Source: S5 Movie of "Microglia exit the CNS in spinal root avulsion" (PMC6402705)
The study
The authors use a laser to injure (avulse) the spinal sensory root in living, anaesthetised zebrafish larvae at 4 days post fertilization, as a model of obstetrical brachial plexus injury. They film how microglia and macrophages respond, and test the role of glutamate and NMDA receptors.

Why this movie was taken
A Tg(pu1:gfp);Tg(sox10:mrfp) larva was soaked in MNI-caged glutamate and its root injured. Once cells reached the injury, glutamate was released with 405 nm light in a 4 µm region outside the spinal cord, at the injury. Filming starts immediately afterwards. Green: microglia and macrophages, which the paper tells apart by their position before injury. Red: sox10+ glia and neurons; red puncta inside green cells are scored as debris. Yellow box: uncaging site. White triangle: the tracked microglia. Single panel, spinning disk confocal. Printed clock 0 to 115 min, apparently about 5 min per distinct frame (methods say 2 min). No scale given.

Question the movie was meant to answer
How do the position and shape of the marked microglia change, if at all, relative to the spinal cord and the box after uncaging?

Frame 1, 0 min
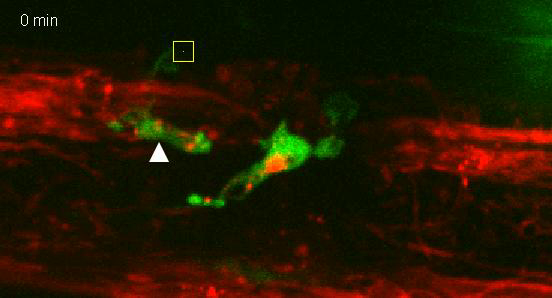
Microglia are the resident phagocytes of the spinal cord, surveying it with motile processes and clearing dying cells. Macrophages normally patrol outside it. Sensory axons from the dorsal root ganglion cross the boundary at the root entry zone, where glia help keep the central and peripheral compartments separate. Avulsing the root damages this crossing, and injured axons and glia can spill glutamate. The experiment asks whether glutamate outside the cord, released from its inert cage by light, is enough to draw a microglia toward it, perhaps through NMDA receptors.

Now, just after uncaging, the pu1+ cells look already engaged with the injury. The tracked microglia lies inside the cord, stretched along the deeper side of the sox10+ band, so it would have to cross most of the band to reach the uncaging site. It carries several sox10+ puncta, so it has probably been engulfing debris. A faint pu1+ process reaches close to the site, but whether it belongs to this cell is unclear. A neighbouring pu1+ cell has a swollen body with a large sox10+ inclusion and a long beaded process, suggesting heavy phagocytosis. The sox10+ band is interrupted around it, perhaps from damage, though tissue out of focus could look similar. This one frame cannot show a response to glutamate.

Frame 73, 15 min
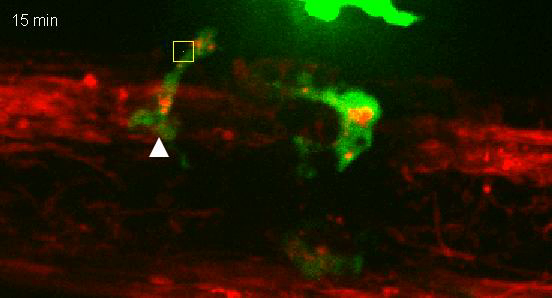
The tracked microglia has moved out of the cord and already partly returned. By 5 min its body, with its sox10+ puncta, lay outside the margin beside the uncaging site. At 10 min it was still outside but past the site, and now it stretches across the margin with one end back near its starting place and a puncta-bearing end still outside. Such speed suggests actin-driven migration through an open or weakened boundary, probably along the path of the faint process seen at the start. The exit fits attraction to glutamate, but injury signals such as ATP could contribute, and one cell without a control cannot separate them. A brief uncaged pulse should disperse quickly, which might explain the turn back.

The debris-laden neighbour stays in the cord. Its inclusion spreads into several pieces at 5 min and regroups into one main mass by 10 min, so its cargo rearranges quickly as the cell changes shape; it loses most of its long process by 15 min. Outside, a very bright pu1+ cell, probably a macrophage, comes nearer.

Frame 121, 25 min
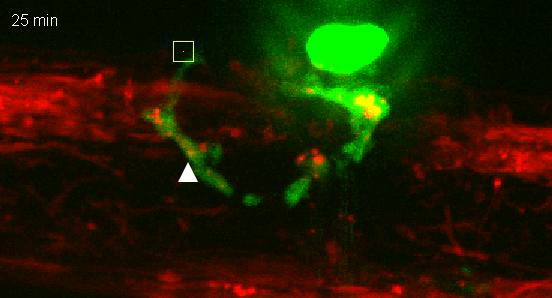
The tracked microglia has now completed its return to the cord. By 20 min it had withdrawn its outer end, sox10+ puncta included, and pushed its opposite end deeper into the cord. At 25 min a thin process again runs from it across the margin to beside the uncaging site. Its body has retreated, but the cell is probably still sampling the injury. Retaining its puncta suggests it carries debris inward, and the fresh process argues against a complete loss of interest once the glutamate pulse has faded.

A third pu1+ cell, deep in the cord at 15 min, has probably migrated toward the margin: its old position is empty, and a pu1+ cell with clustered sox10+ puncta now lies near the debris-laden neighbour. That neighbour stays put, reshaping its lower end around its inclusion.

The presumed macrophage reached the margin with a pointed front, then rounded up beside the neighbour without visibly entering. Its glare may exaggerate the neighbour's brightness.

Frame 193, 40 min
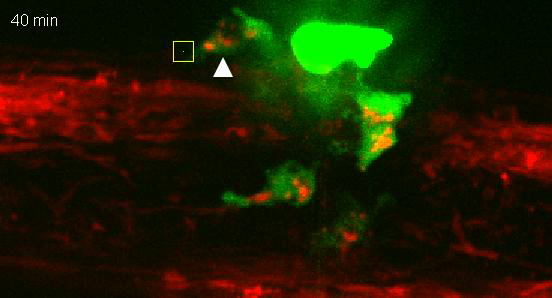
The tracked microglia is shuttling through the cord boundary rather than responding once. By 30 min its body and sox10+ puncta had moved out beside the uncaging site, as if following the thin process seen at 25 min. At 35 min it stretched across the margin, puncta at the site and tail in the cord; by 40 min it is fully outside again, beyond the box toward the presumed macrophage. The sox10+ tissue has slid about one box width in that direction since the start, so the cell has not clearly overshot the tissue that received the glutamate. Because it keeps leaving, my idea that fading glutamate ended its attraction looks too simple. Uncaged glutamate should have dispersed by now, so lasting injury cues or an easy path may sustain these trips.

In the cord, the debris-laden neighbour has withdrawn its arm along the margin and compacted. Its inclusion is in several pieces again, as at 5 min, so this may be rearrangement rather than digestion. The third cell touched or overlapped it, then pulled away. A fourth pu1+ cell with sox10+ debris approaches from deeper; it was faint near the third cell's old position at 35 min, so it could be a new recruit or that same deep cell, which would leave the third cell's origin open. The presumed macrophage changes shape but stays outside.

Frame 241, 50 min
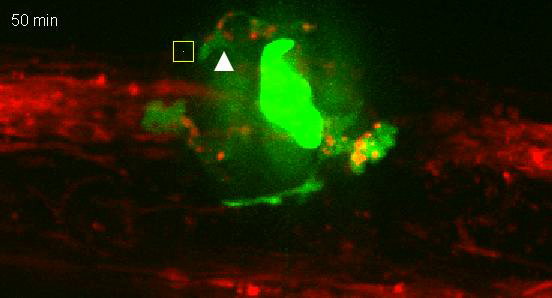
The tracked microglia has settled outside the cord for now instead of shuttling straight back. It stays beyond the uncaging site and thins into an arch around a dark, rounded space, one foot beside the site and its sox10+ puncta strung around the space and along the far arm. The space could be a vacuole or an object being wrapped. Staying this long after the pulse again points to lasting cues at the injury.

The biggest change is the presumed macrophage. It rounds up and points toward the cord by 45 min, then elongates across the margin, its tip near the debris-laden neighbour by 50 min. It may have entered through the damaged boundary, or it may be crawling above or below the cord; this view cannot give its depth.

The neighbour shrinks and its inclusions scatter again, which internal rearrangement could explain without digestion. At 45 min pu1+ fragments lie along the cord between it and the third cell, their owner unclear. The third cell probably moves toward and along the margin, trailing a puncta-bearing tail. The fourth is no longer identifiable, and the thin pu1+ process deeper in the cord has no clear owner.

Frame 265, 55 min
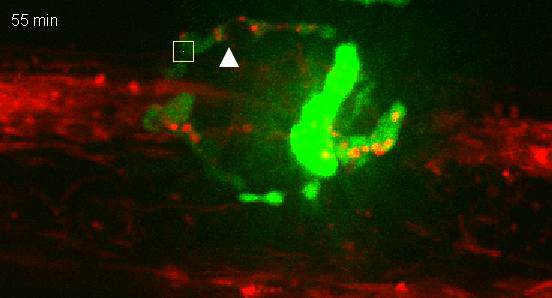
The tracked microglia is spreading in two directions while remaining mostly outside the cord. Its foot now runs back through the uncaging site to the cord margin, while its far arm has lengthened away from the site with its sox10+ puncta strung along it. The lower rim of the dark space beneath the arch is no longer visible, so the space may have opened, although a rim too thin to see would leave a vacuole possible. The cell may be probing both the cord and the wound before committing its body.

The presumed macrophage has shifted its bulk further across the margin, leaving a narrower rear outside, as expected if it is crawling inward. The debris-laden neighbour, compact at 50 min, extends an arm again, its inclusions spread into a row that ends against the macrophage. Sox10+ signal over the macrophage could be debris transfer, but overlap is equally likely.

The third cell's faint tail now reaches the deep process, a possible owner, though that process is brighter and has separated into pieces. The edge of another pu1+ cell shows outside the cord, perhaps a further recruit.

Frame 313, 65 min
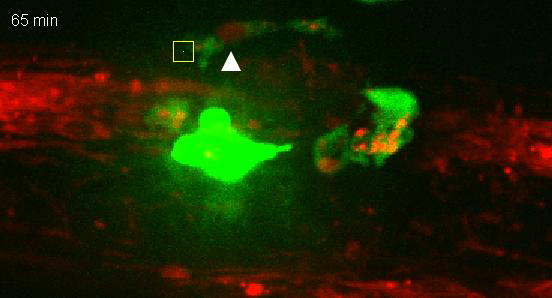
The tracked microglia, still outside, has gathered a large body of sox10+ material. A dim, rounded sox10+ body about one box width across fills the space under its arch by 60 min, where there was almost no sox10+ signal at 55 min, and it brightens by 65 min while fewer puncta remain around it. Zebrafish microglia are known to fuse phagosomes into one large compartment, the gastrosome (PMC13250125), so merging cargo is a good explanation, but newly engulfed debris or a body coming into focus could look alike. The cell withdraws its foot from the cord margin, and its far arm shortens, then re-extends, consistent with probing.

The presumed macrophage now lies wholly over the cord. It drew in its outer end by 60 min, then crossed more than its own length along the cord to beside the third cell by 65 min, consistent with fast actomyosin-driven crawling; its depth is still unproven. A tapered end points toward its former place. A small sox10+ spot overlaps it, but the third cell's tail lay there at 60 min and could supply it. That tail broke into pieces by 60 min and is hidden by glare at 65 min.

The debris-laden neighbour gathers its inclusions, then spreads into a broad lobe. A pu1+ ring with a sox10+ inclusion appears where the macrophage had been, perhaps a phagocytic cup or another cell it had hidden.

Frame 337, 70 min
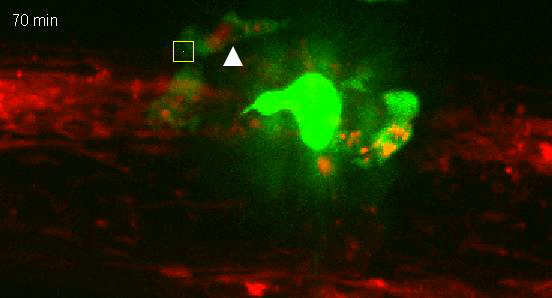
The presumed macrophage has reversed, crawling back along the cord from beside the third cell to the debris-laden neighbour within 5 min. Its bulk now lies beside that neighbour, with a tapered process pointing back the way it came. The tapered end at 65 min pointed in this new direction, so it was probably a new leading edge or a retained second front. Such quick repolarisation suggests searching among several local cues, not steady pursuit of one. The sox10+ spot that lay over it did not travel with it, as expected if the spot belonged to the third cell, though glare could hide it.

The inclusion from the pu1+ ring stays in place just beyond the macrophage, while the ring itself is lost in glare. The neighbour narrows and its inclusions gather again.

The tracked microglia remains outside. It shortens its far arm and shifts its large sox10+ body, now elongated and brighter, toward the uncaging site. The third cell, its tail withdrawn, spreads toward the margin below the site; whether the two touch is unclear.

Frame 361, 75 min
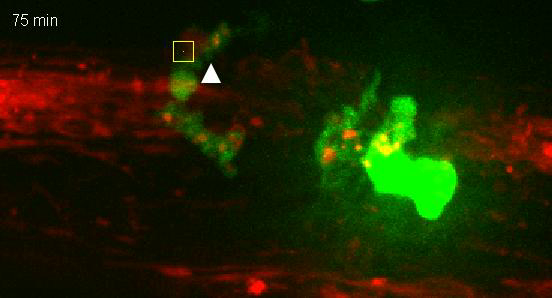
The presumed macrophage has abandoned its process toward the third cell and crawled the opposite way, past the debris-laden neighbour and deeper within the cord's outline. Covering about two of its own body widths in 5 min suggests fast amoeboid movement, although it could be passing above or below the cord. The neighbour largely holds its place, and its inclusions now overlap the macrophage's edge, which shows close apposition but not debris transfer.

The macrophage's departure uncovers a dimmer, branched pu1+ cell around sox10+ inclusions that stayed nearly in place. The ring at 65 min was therefore probably a separate phagocyte, not the macrophage's cup, and some inclusions I gave to the neighbour may be its own.

The tracked microglia draws in its far arm, and pu1+ signal now runs from outside, past the uncaging site, to a rounded body at the cord margin. Its large sox10+ body has moved back to the site but is still outside. It may be re-entering. The third cell, stretched deeper with its puncta in a row, appears to meet it, so their border is uncertain.

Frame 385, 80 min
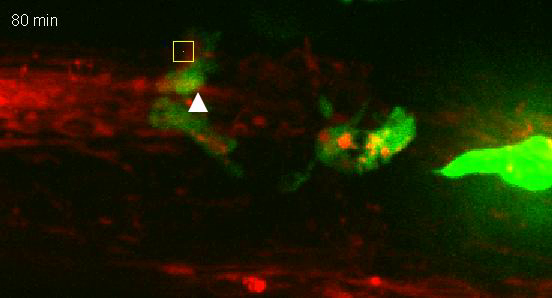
The tracked microglia is probably re-entering the cord, but only in part. Its body has broadened at the cord margin, while its outer arm has shrunk to a faint remnant beside the uncaging site. That remnant still holds the large sox10+ body, now dim and irregular, so the cargo has not yet crossed with the cell body. A narrow dim gap now separates the microglia from the third cell, which suggests two touching cells rather than one. The third cell spreads along the margin and tapers deeper, its puncta merged into a streak.

The presumed macrophage keeps crawling along the cord, away from the injury, and is leaving view. The narrow end pointing back is probably its trailing rear. The sox10+ spot over it is not evidence of cargo: a punctum already sat at that position at 75 min, so the cell has simply moved over it.

The debris-laden neighbour stays behind with its inclusions, further weakening the case for transfer to the macrophage. It now abuts the branched phagocyte, which has sent a thin process deeper; both still hold debris.

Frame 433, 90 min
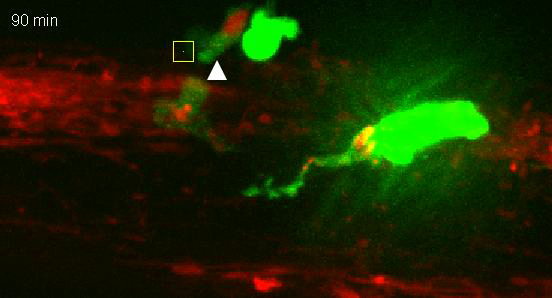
The tracked microglia has left the cord again, so its probable re-entry at 80 min was aborted or only partial. By 85 min it stretches from the margin past the uncaging site, with sox10+ debris along its arm. By 90 min it lies outside, separated from the cord by a gap, its large inclusion at its far end. A lobe stays at the margin with the third cell, whose puncta now cluster in its body; it probably belongs to that cell, so ownership of the 80 min body is uncertain.

A second very bright pu1+ cell, probably another macrophage, arrives outside, elongated, then rounds up beside the microglia's debris-laden end. They may touch, but nothing shows transfer.

The first presumed macrophage did not leave: its narrow end blunted by 85 min and probably became the new front, bringing it back over the two debris-laden phagocytes. Its glare hides most of them. A long, branched process with a sox10+ spot now reaches deeper into the cord, probably sent out by one of the pair, whose earlier thin process had withdrawn by 85 min.

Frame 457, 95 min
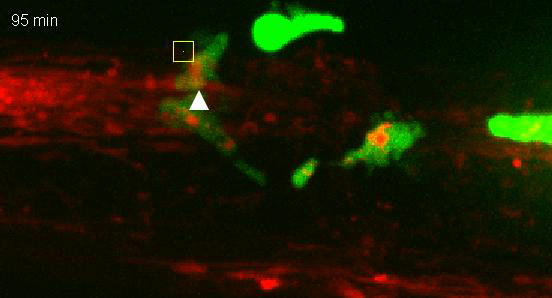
The tracked microglia is heading back into the cord, carrying its debris with it. Its large sox10+ inclusion, at the far outer end at 90 min, now lies in the cord-facing end at the margin, while a tapered outer end trails beside the uncaging site. The second presumed macrophage has parted from it and stretches away from the injury; because the microglia kept the inclusion, their apposition did not hand over that cargo. The third cell lies just inside the margin, lengthening its puncta-bearing tail deeper, so the two still look like separate cells.

The first macrophage has crawled along the cord to the edge of view, again without settling. Its sox10+ streak overlies tissue that was already labelled there. It uncovers one pu1+ body with clumped inclusions where I expected two phagocytes, so they may overlap, or one has moved. The long branched process is gone; a small pu1+ piece with sox10+ spots near its former path may be a detached fragment, a part still joined by an unseen thread, or a small cell.

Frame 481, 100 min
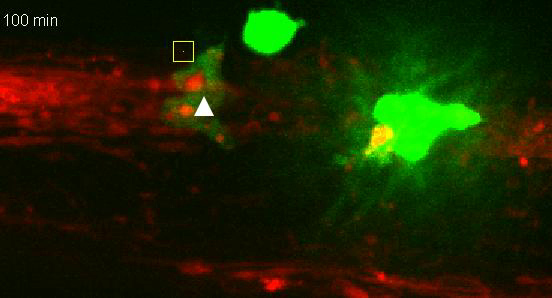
The tracked microglia is drawing itself together at the cord boundary, its re-entry further on but not complete. Its outer end shortens beside the uncaging site, while its large sox10+ inclusion, which spanned the margin at 95 min, is rounder and now lies just inside it, over the sox10+ band. Its pu1+ signal now meets that of the third cell, which has withdrawn most of its deep tail and gathered its puncta closer. The gap between them has closed, suggesting contact, but fusion or debris exchange cannot be inferred.

The first presumed macrophage has reversed yet again, crawling back from the edge of view and spreading into several lobes over the debris-laden phagocyte. This repeated return suggests that a local cue, perhaps dying-cell debris, holds its interest. The sox10+ tissue it covered at 95 min stays behind, and the phagocyte's main inclusion keeps its place, so again neither shows cargo transfer. The small pu1+ piece is gone; it may have been retracted, engulfed, hidden by glare or left focus.

The second presumed macrophage pulls in its extended arm and rounds up outside the cord, so that stretch was not a departure.

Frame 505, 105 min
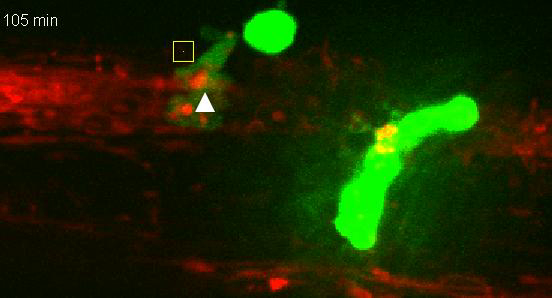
The tracked microglia has stalled at the cord boundary instead of finishing its re-entry. It has pushed its outer end out again, past the uncaging site and toward the second presumed macrophage, as a forked arm with a small sox10+ spot near one tip. Its large inclusion stays at the margin, now less round. The cell is probably sampling the wound while its debris-laden part remains anchored. The third cell withdraws the rest of its deep tail and compacts around its puncta, still against the microglia.

The first presumed macrophage has changed from lobed to long and bent within 5 min, reaching deeper past the debris-laden phagocyte while its other end stays put. It narrows beside the phagocyte's inclusions, perhaps bending around that cell, although a second bright cell joined end to end could look the same. The inclusions separate into two clumps but barely move, so uptake by the macrophage is not shown. The second macrophage loses its small protrusion and stays rounded outside.

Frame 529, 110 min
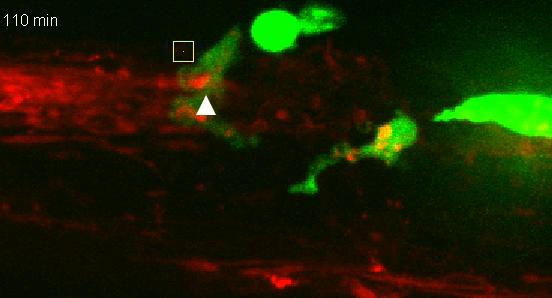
The first presumed macrophage has again left the debris-laden phagocyte, pulling in its deep limb and crawling along the cord to the edge of view, with a tapered end, probably its rear, pointing back. One bright body remains in view, which favours the single bent cell at 105 min, although a second could have left. The phagocyte keeps its main inclusions nearly in place, so another close visit has ended without visible debris transfer. It now sends a long process deeper, with sox10+ spots near its base and a broadened tip. The tip lies beyond where the macrophage had been, so that part is newly extended. Its visible connection supports this cell as the source of the similar process at 90 min.

The tracked microglia remains stalled across the margin: it consolidates its fork into one arm, while its large inclusion flattens in place. The third cell re-extends a puncta-bearing tail deeper, so its compaction was temporary. The second macrophage holds position, but a dimmer lobe on its far side could be a new protrusion or another cell.

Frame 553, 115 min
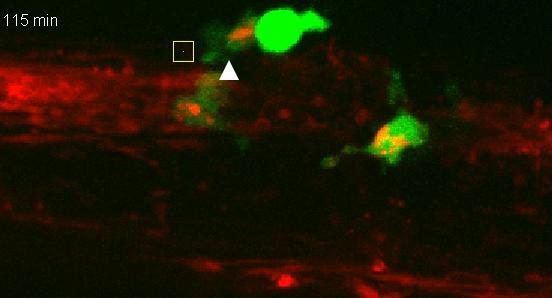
The tracked microglia has ended its stall by moving out of the cord once more. Its large sox10+ inclusion, at the margin at 110 min, now lies in its outer end against the second presumed macrophage, and a dim gap separates it from the third cell. The debris-laden part was therefore not firmly anchored, as I suggested at 105 min. The cell's repeated crossings outlast any plausible glutamate pulse, so glutamate may have prompted the first exit, but lasting wound cues or an open path probably sustain the rest; one cell without a control cannot decide.

The third cell stays at the margin and has withdrawn most of its tail again. The first macrophage has left view, and the sox10+ tissue it overlay remains. The debris-laden phagocyte keeps its inclusions and retracts its deep process to a thin, bulb-tipped strand. Faint pu1+ signal now extends from it toward the margin, perhaps a new process or another cell. The second macrophage's far lobe has brightened and broadly joins its body, favouring a protrusion.

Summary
Microglia clear debris inside the spinal cord, and macrophages patrol outside it. Root avulsion damages the crossing between the two compartments and probably releases glutamate and other injury cues. At 0 min the tracked microglia lay inside the cord along the deep side of the sox10+ band, already carrying sox10+ debris. It was outside beside the uncaging site by 5 min and back in the cord by 20 min, then outside again at 30 min. From 40 to 70 min it stayed mostly outside, arching and extending arms, and a large sox10+ body appeared under its arch at 60 min. It probably re-entered in part at 75–80 min with this cargo still outside, was outside at 90 min, straddled the margin at 95–110 min with the cargo just inside it from 100 min, and ended outside against a second presumed macrophage at 115 min. Meanwhile, the first presumed macrophage crossed into the cord's outline around 50–65 min and crawled repeatedly past debris-laden phagocytes, which largely held their places. Its depth is unproven. The cells behaved as mobile, rapidly repolarising phagocytes, with no visible handover of debris.

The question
The movie answers the descriptive question well. The marked microglia changes from a stretched cell inside the cord (0 min) to one outside by 5 min, returns, and crosses repeatedly. It becomes a thin arch (50 min), straddles the margin (95 min) and ends outside, with its debris in its outer end (115 min). Its identity is least certain at 75–80 min, where it meets the third cell. Positions relative to the box need care: the box is fixed, while the sox10+ tissue beside it slides about one box width by 40 min and about three by the end. Late distances from the box are therefore not distances from the tissue that received the glutamate.

The movie only partly addresses cause. The prompt exit fits attraction to glutamate, but there is no pre-uncaging period, light-only control or NMDA receptor block here, and the later crossings outlast any plausible pulse. In the paper's root-injury movies S3 and S10, whose legends mention no uncaging, microglia also leave the cord and come back, so injury alone can produce such trips.

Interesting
First, the microglia crosses the boundary in both directions with its sox10+ cargo. In this injury model, microglia that leave can return to the cord carrying peripheral debris (PMC10562931); whether this cell's cargo came from outside is not shown, as it held debris at the start. The injury might also leave a reusable gap. The movements are fairly certain; their function is not. Photoconverting the debris and labelling the boundary glia would test both ideas.

Second, the first presumed macrophage repeatedly leaves and revisits debris-laden phagocytes (70–110 min), reversing within about 5 min. Local cues might hold it there. The returns are clear, but its depth and identity are not. Three-dimensional imaging with separate macrophage and microglial markers, plus ablation of one phagocyte, would test this.

Third, the dark space ringed by puncta in the tracked microglia (45–50 min) is replaced by one large sox10+ body at 60 min, which brightens through 70 min. Phagosomes might be fusing into a gastrosome, as known in zebrafish brain microglia (PMC13250125). My confidence is moderate, because new uptake or a focus change could look alike. Phagosome membrane and acidification reporters, imaged in depth every few seconds, would distinguish these. The debris-laden neighbour's inclusions, by contrast, spread and regroup repeatedly from 5 min on, so they do not show phagosome division.

